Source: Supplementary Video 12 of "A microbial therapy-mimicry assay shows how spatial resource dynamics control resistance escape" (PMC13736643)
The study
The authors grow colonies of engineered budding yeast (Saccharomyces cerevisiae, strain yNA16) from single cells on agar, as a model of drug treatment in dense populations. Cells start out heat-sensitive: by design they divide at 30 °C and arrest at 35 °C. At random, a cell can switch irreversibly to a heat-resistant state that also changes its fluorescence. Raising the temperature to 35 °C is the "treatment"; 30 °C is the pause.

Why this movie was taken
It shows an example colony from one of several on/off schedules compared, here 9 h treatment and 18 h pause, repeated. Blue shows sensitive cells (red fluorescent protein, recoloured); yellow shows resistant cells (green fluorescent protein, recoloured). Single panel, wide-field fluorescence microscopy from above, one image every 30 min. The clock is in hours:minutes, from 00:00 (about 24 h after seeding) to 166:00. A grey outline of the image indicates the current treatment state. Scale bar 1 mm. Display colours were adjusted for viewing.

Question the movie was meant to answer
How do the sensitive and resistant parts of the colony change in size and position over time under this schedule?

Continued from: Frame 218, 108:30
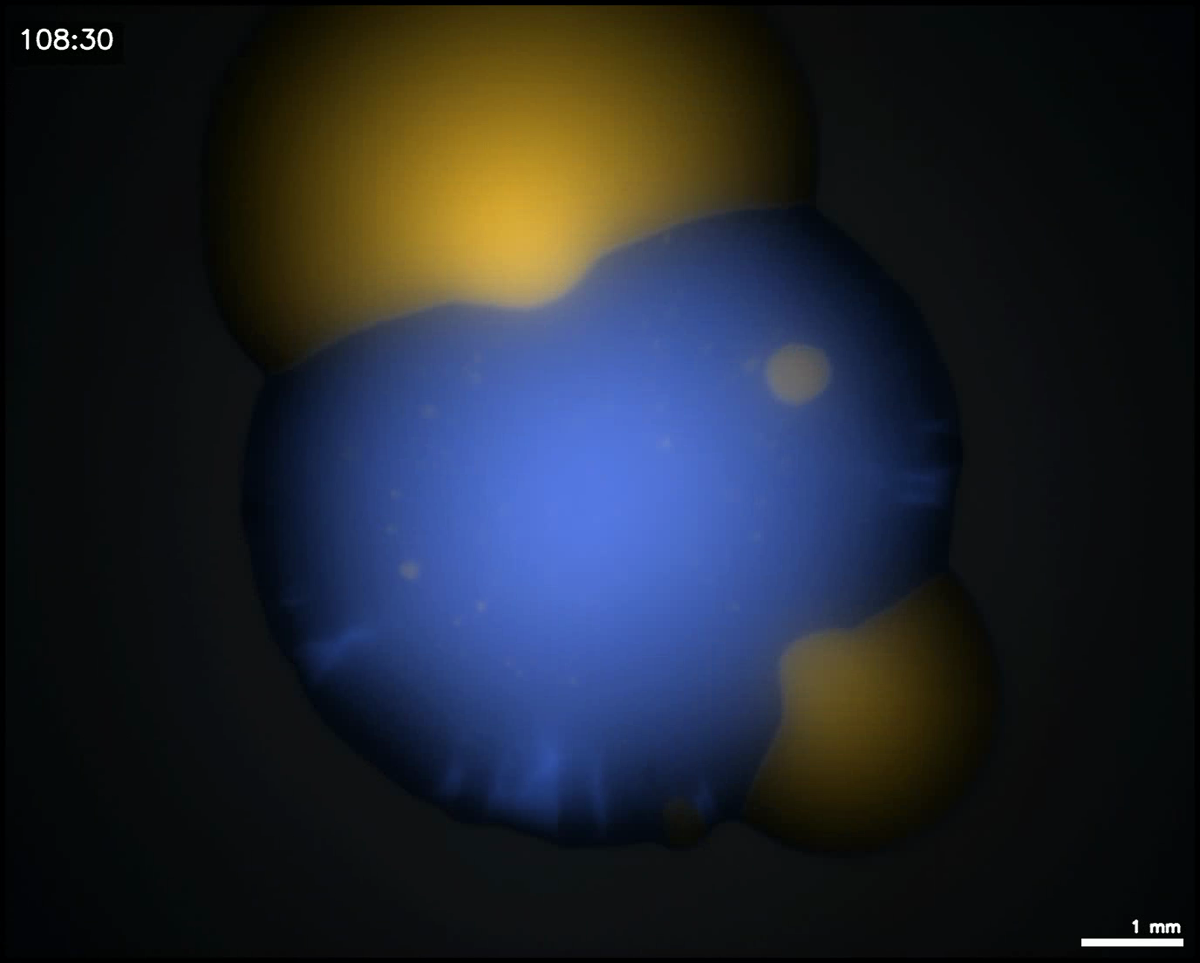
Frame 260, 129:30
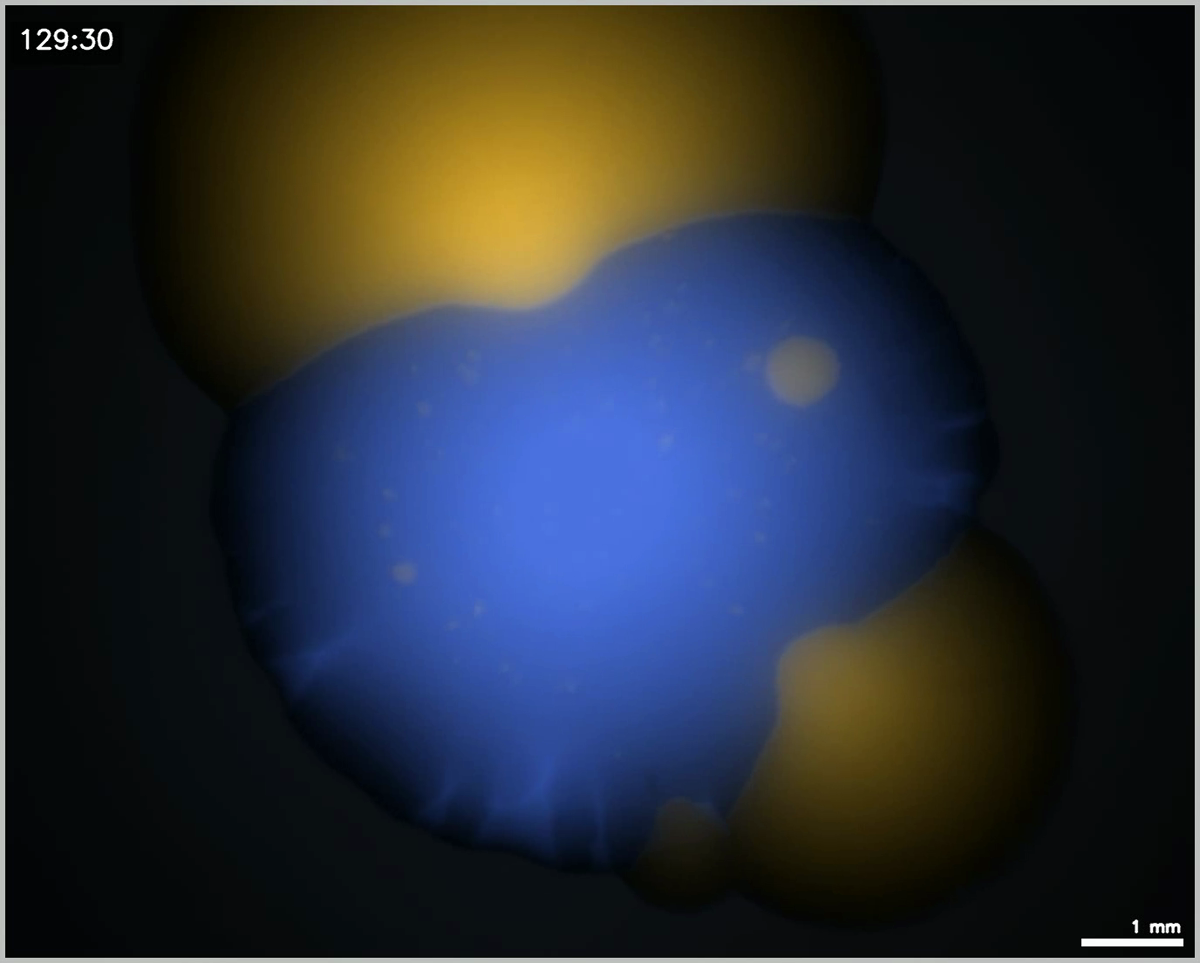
The third resistant clone has escaped, using the slow recovery of its sensitive neighbours. Level with the rim at 108:30, it bulges visibly by about 113:00 and is now about 1.2 mm wide, reaching about 0.3 mm beyond the adjacent sensitive edge. It met the second clone at about 119:30, cutting the sensitive strip between them off from open agar; those sensitive cells probably have little further room to contribute to the front.

The sensitive edge again stalls during the pause, gaining roughly 0.01 mm per hour until about 119:00, then about 0.02, and it keeps moving after heat returns at 126:00. Sensitive regrowth is therefore again poorly timed to contain escapees.

The large clone widens from 6.0 to 7.4 mm, about 0.033 mm per hour per flank, and the second advances about 0.036. Both are slower during the pause and quicken after 126:00, so the slight drop since the last heat may partly reflect cooler agar as well as declining nutrients. Their deep borders stay nearly fixed. The buried clone reaches only about 0.7 mm, still enclosed.

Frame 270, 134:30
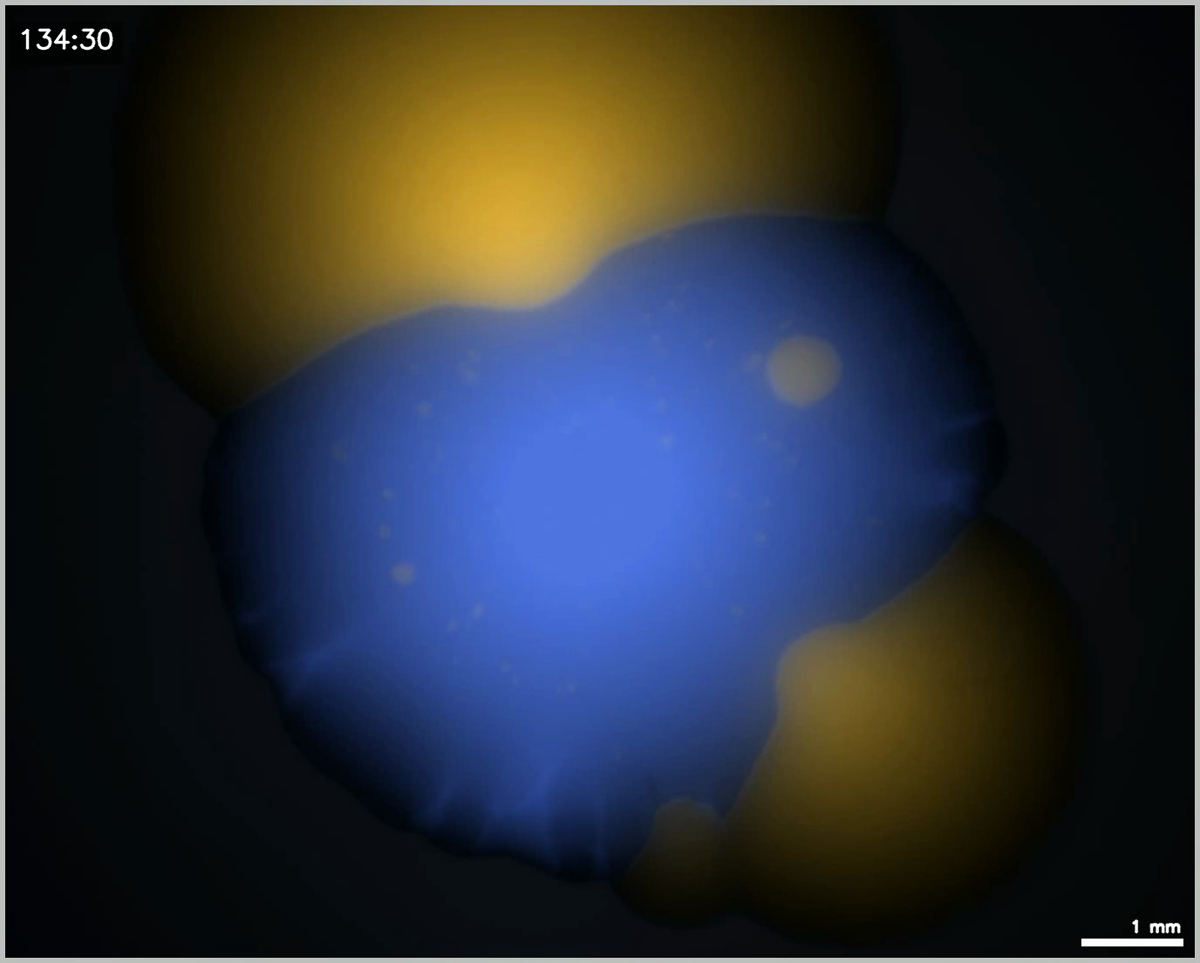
Heat remains on, and resistant cells at the open edge still out-expand the partly arrested sensitive population about twofold. The sensitive free edge gains about 0.09 mm in 5 h, or 0.018 mm per hour, against 0.026 and 0.021 at this stage of the last two cycles. This steady step down is larger than the measurement error and fits a slow decline in sensitive regrowth.

The resistant picture is mixed. The large clone widens from about 7.4 to 7.7 mm, roughly 0.03–0.035 mm per hour per flank, at most slightly less than one cycle ago, while the second clone advances about 0.03, down from 0.04. Heat arrest cannot explain slowing in resistant cells, so if it is real, shared nutrient depletion or drying agar is more likely, and may also contribute to the sensitive decline.

The third clone's tip advances about 0.16 mm, nearly twice as far as the adjacent sensitive rim, while its deep border and those of its larger neighbours stay put. The buried clone remains enclosed at about 0.7 mm.

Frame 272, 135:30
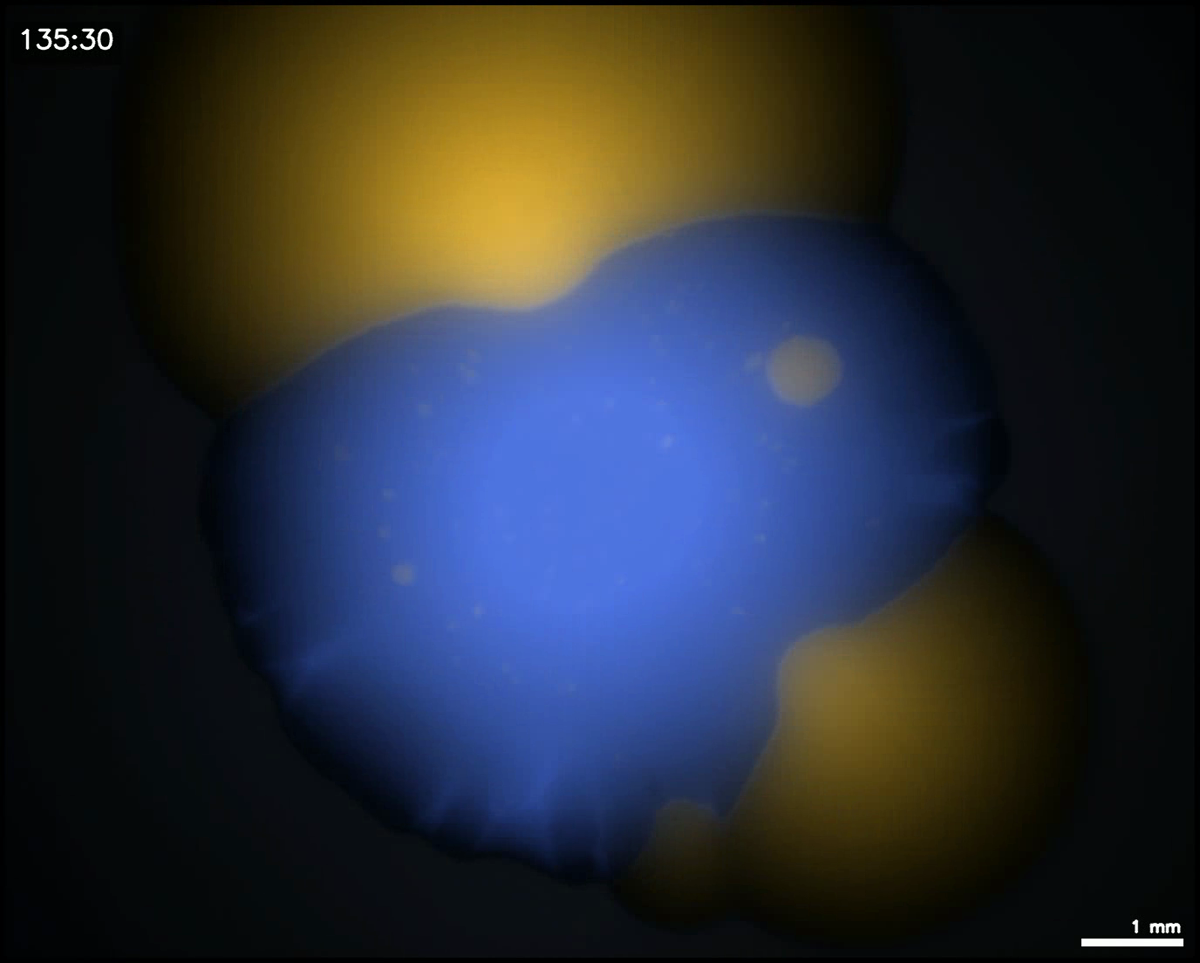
The fifth heat period ends with no abrupt change: the sensitive population is still creeping and the resistant clones are still growing where they have open agar. The outline is present at 135:00 and gone by 135:30, so this hour mostly reflects late treatment. The sensitive free edge gains at most about 0.02 mm, which is too little to separate slow growth from arrest. If earlier cycles are a guide, its deepest stall will come during the pause now starting.

The large resistant clone widens by roughly 0.05 mm, and the second and third clones advance their outer edges by only about 0.03 mm. These small steps fit the slower resistant growth of this cycle, but cannot show further decline. Their deep borders stay fixed and the buried clone remains near 0.7 mm, so access to open agar still appears to decide which resistant cells expand.

The GFP-channel shift at 135:00 again comes 27 h after the last and reverses within one frame, so it is not switching.

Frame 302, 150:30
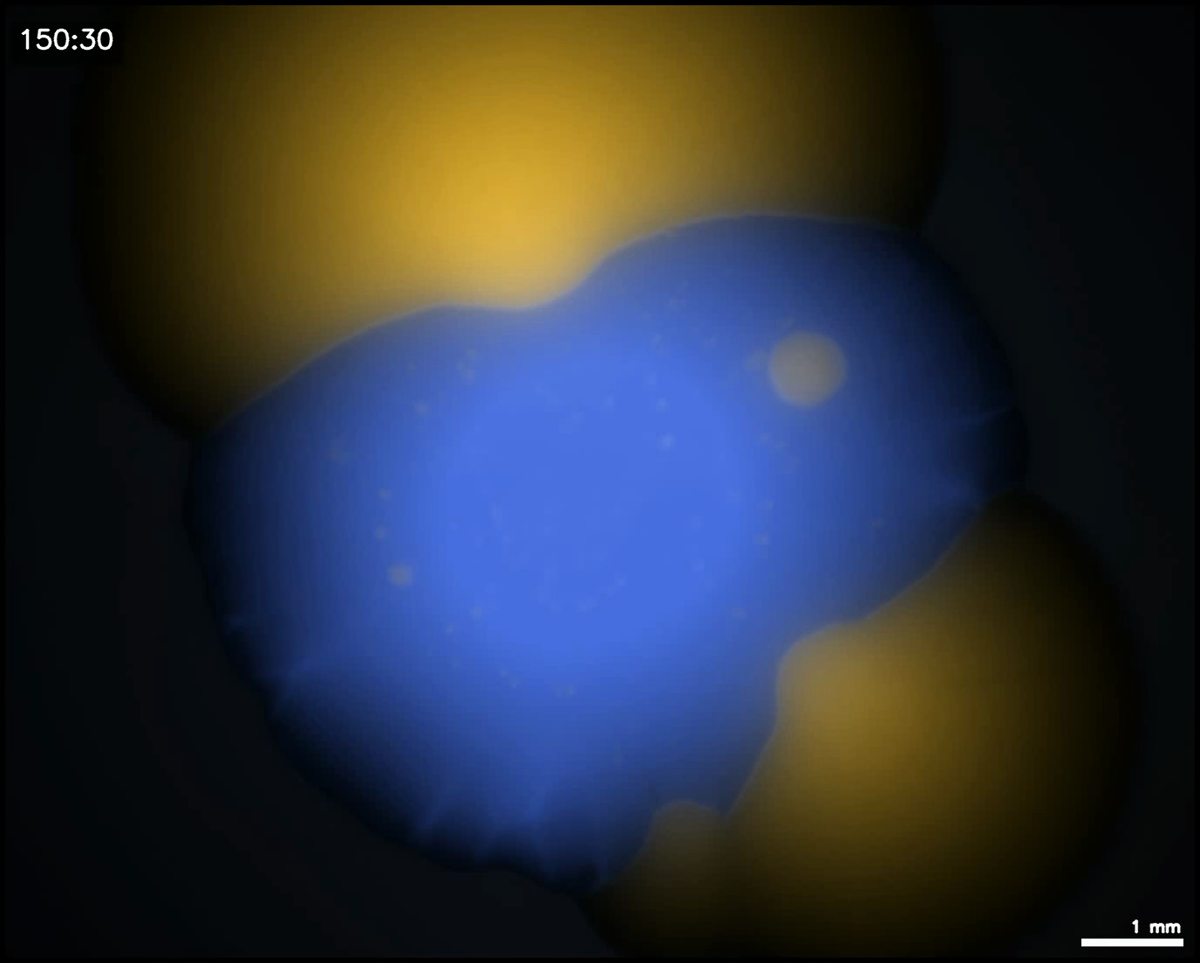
The sensitive population spends almost this whole pause stalled, as in earlier cycles, while resistant cells on open agar take more of its rim. Between 135:30 and 150:30, with no heat outline, the sensitive free edge creeps only about 0.01 mm per hour, with no clear pick-up yet. Slow recovery from arrest probably dominates, although depletion could add to it.

The large resistant clone widens from about 7.7 to 8.6 mm, or 0.027 mm per hour per flank, and the second clone advances about 0.03. Both are somewhat slower than in the previous pause, where they gained about 0.03 and 0.035, so even cells that ignore heat are now losing speed. Both still creep around the right-flank sensitive sector, narrowing its outlet to agar from about 3.0 to 2.8 mm, and the third clone also spreads sideways. Deep borders stay nearly fixed, and the buried clone only edges up from 0.73 to about 0.78 mm.

The sensitive reporter's bright central plateau broadens without matching edge growth, perhaps through protein maturation or vertical thickening, though display saturation could exaggerate it.

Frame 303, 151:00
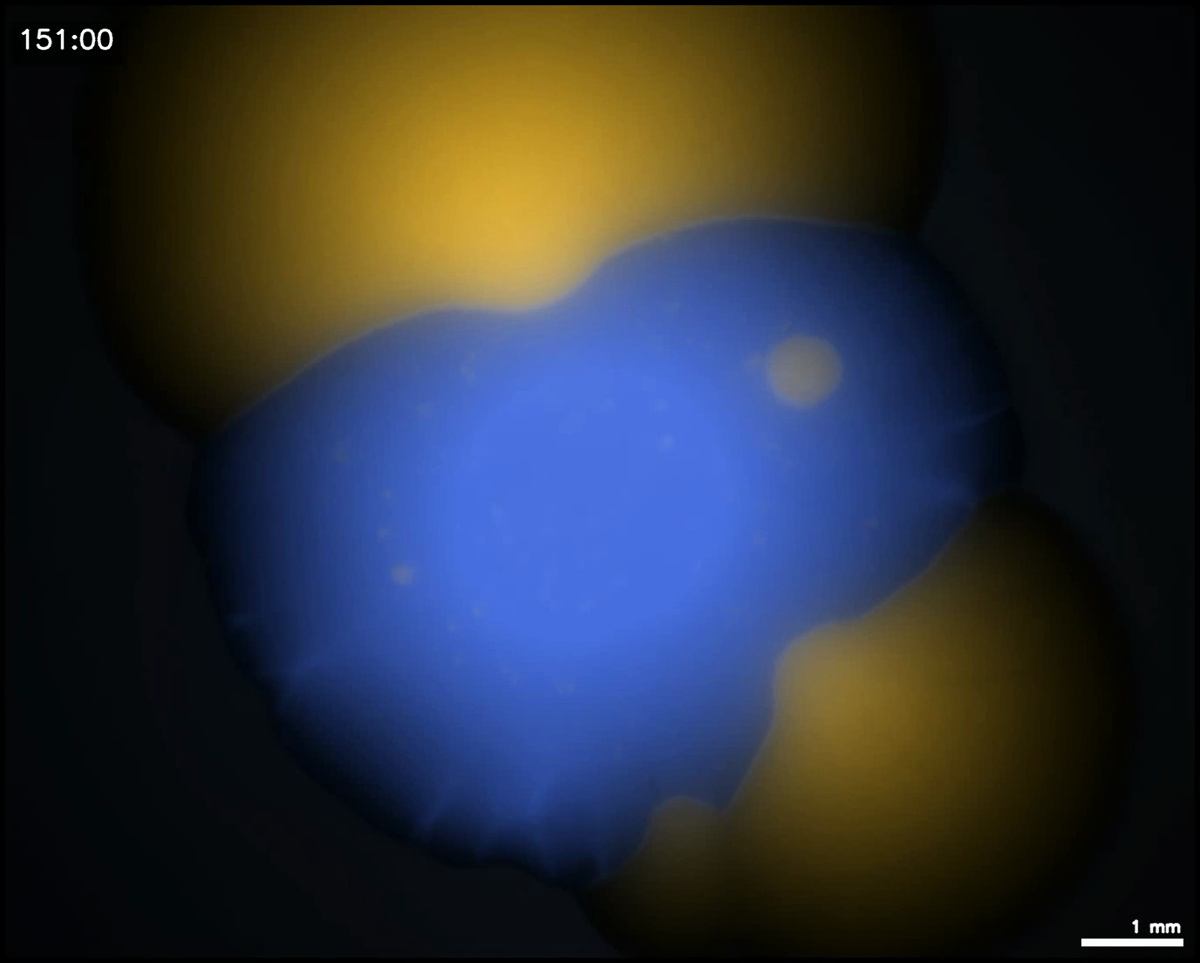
The colony shows no resolvable biological change in this half hour. The pause continues, with no heat outline, so sensitive cells are probably still recovering from arrest, while resistant cells should keep growing wherever they reach open agar.

All populations appear to draw inward together. The buried clone and interior specks shift toward the colony centre, and the free edges of both sensitive and resistant cells retreat by roughly 1%. Yeast cannot withdraw across agar like this, and many specks blur at the same moment, so a change of focus or magnification is the likely cause, not cell death or shrinkage.

The sensitive reporter's central plateau also narrows abruptly, too fast for protein loss across a dense population. My last note's broadening was therefore probably at least partly optical, and the buried clone's apparent gain from 0.73 to 0.78 mm is equally doubtful, since it now measures about 0.72 mm. Its confinement still stands.

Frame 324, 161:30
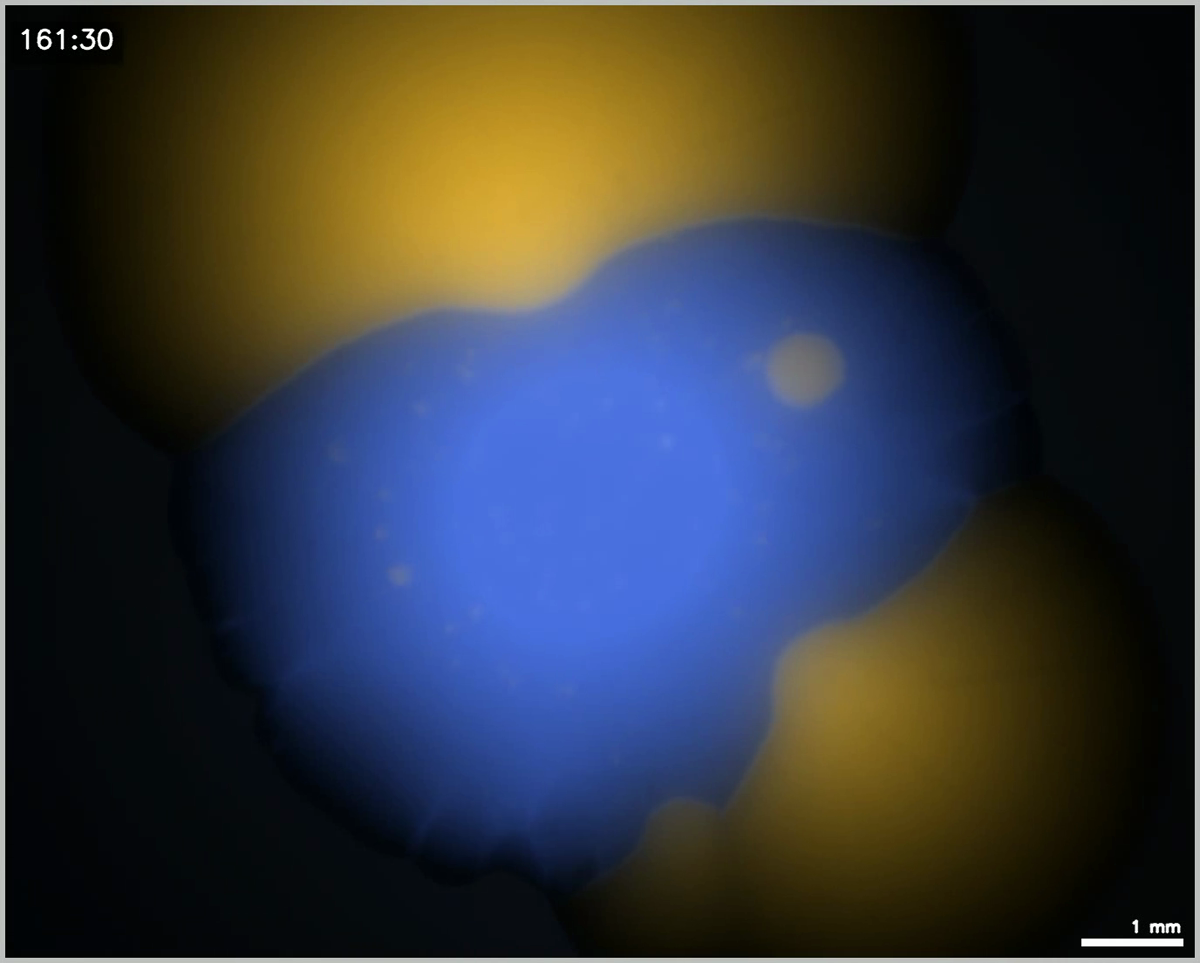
The sensitive population has begun its late recovery, and once again much of this regrowth falls within heat, which is on by 153:00 and continues at 161:30. Its free edge gains about 0.18 mm, roughly 0.017 mm per hour, up from 0.009–0.013 during the stall, with no arrest resolvable yet. The dim sensitive rim widens, as expected for a thin or newly grown margin. It also becomes more lobed, with some bright streaks leading toward indentations; sensitive lineages probably resume division unevenly, or meet locally different nutrient supplies.

Resistant cells on open agar still lead. The large clone widens from about 8.5 to 9.1 mm, or 0.026 mm per hour per flank, and the second advances about 0.03, so neither has clearly slowed further. Together they narrow the outlet of the sensitive sector between them from about 2.7 to 2.6 mm. The third clone spreads along the rim. Deep borders stay fixed and the buried clone remains confined, at about 0.75 mm.

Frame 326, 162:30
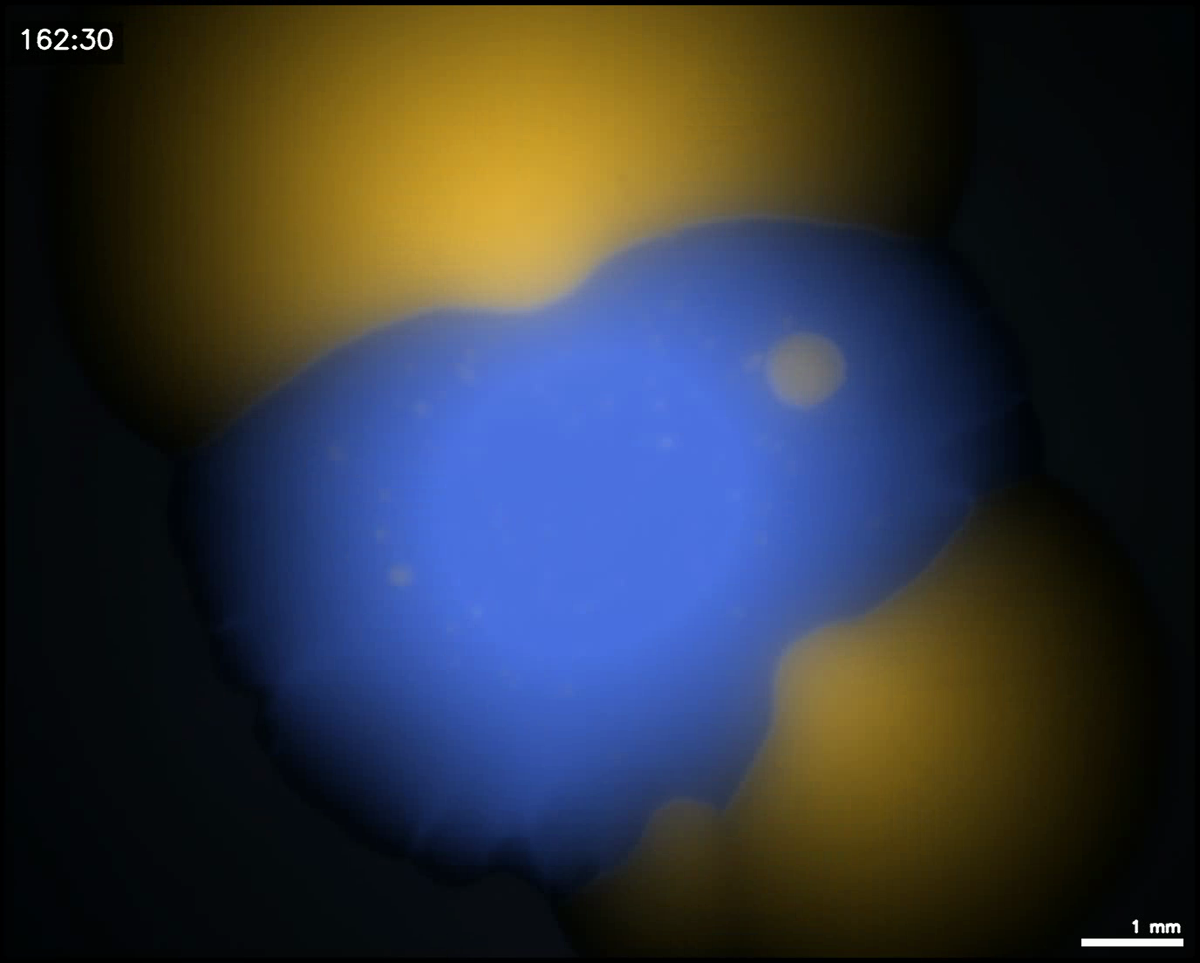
The sixth heat period ends with no resolvable change in the front: the sensitive population advances by less than about 0.02 mm, and the resistant clones' free edges by no more than roughly 0.03 mm. The outline is still present at 162:00 and gone by 162:30, so this hour mostly reflects late treatment. Such small steps cannot separate creeping growth from arrest, but earlier cycles suggest sensitive cells will stall most deeply in the pause now starting.

At 162:00 the GFP signal shifts, 27 h after the last such shift, while the sensitive reporter's central plateau shrinks, then returns broader within 30 min. Cells cannot lose and regain protein that fast, so this is optical. The same frame shows the interior GFP specks more clearly, in unchanged positions. If they are switched clones, resistance has arisen many times, yet only the few lineages with access to open agar have expanded substantially. The buried clone stays confined near 0.75 mm.

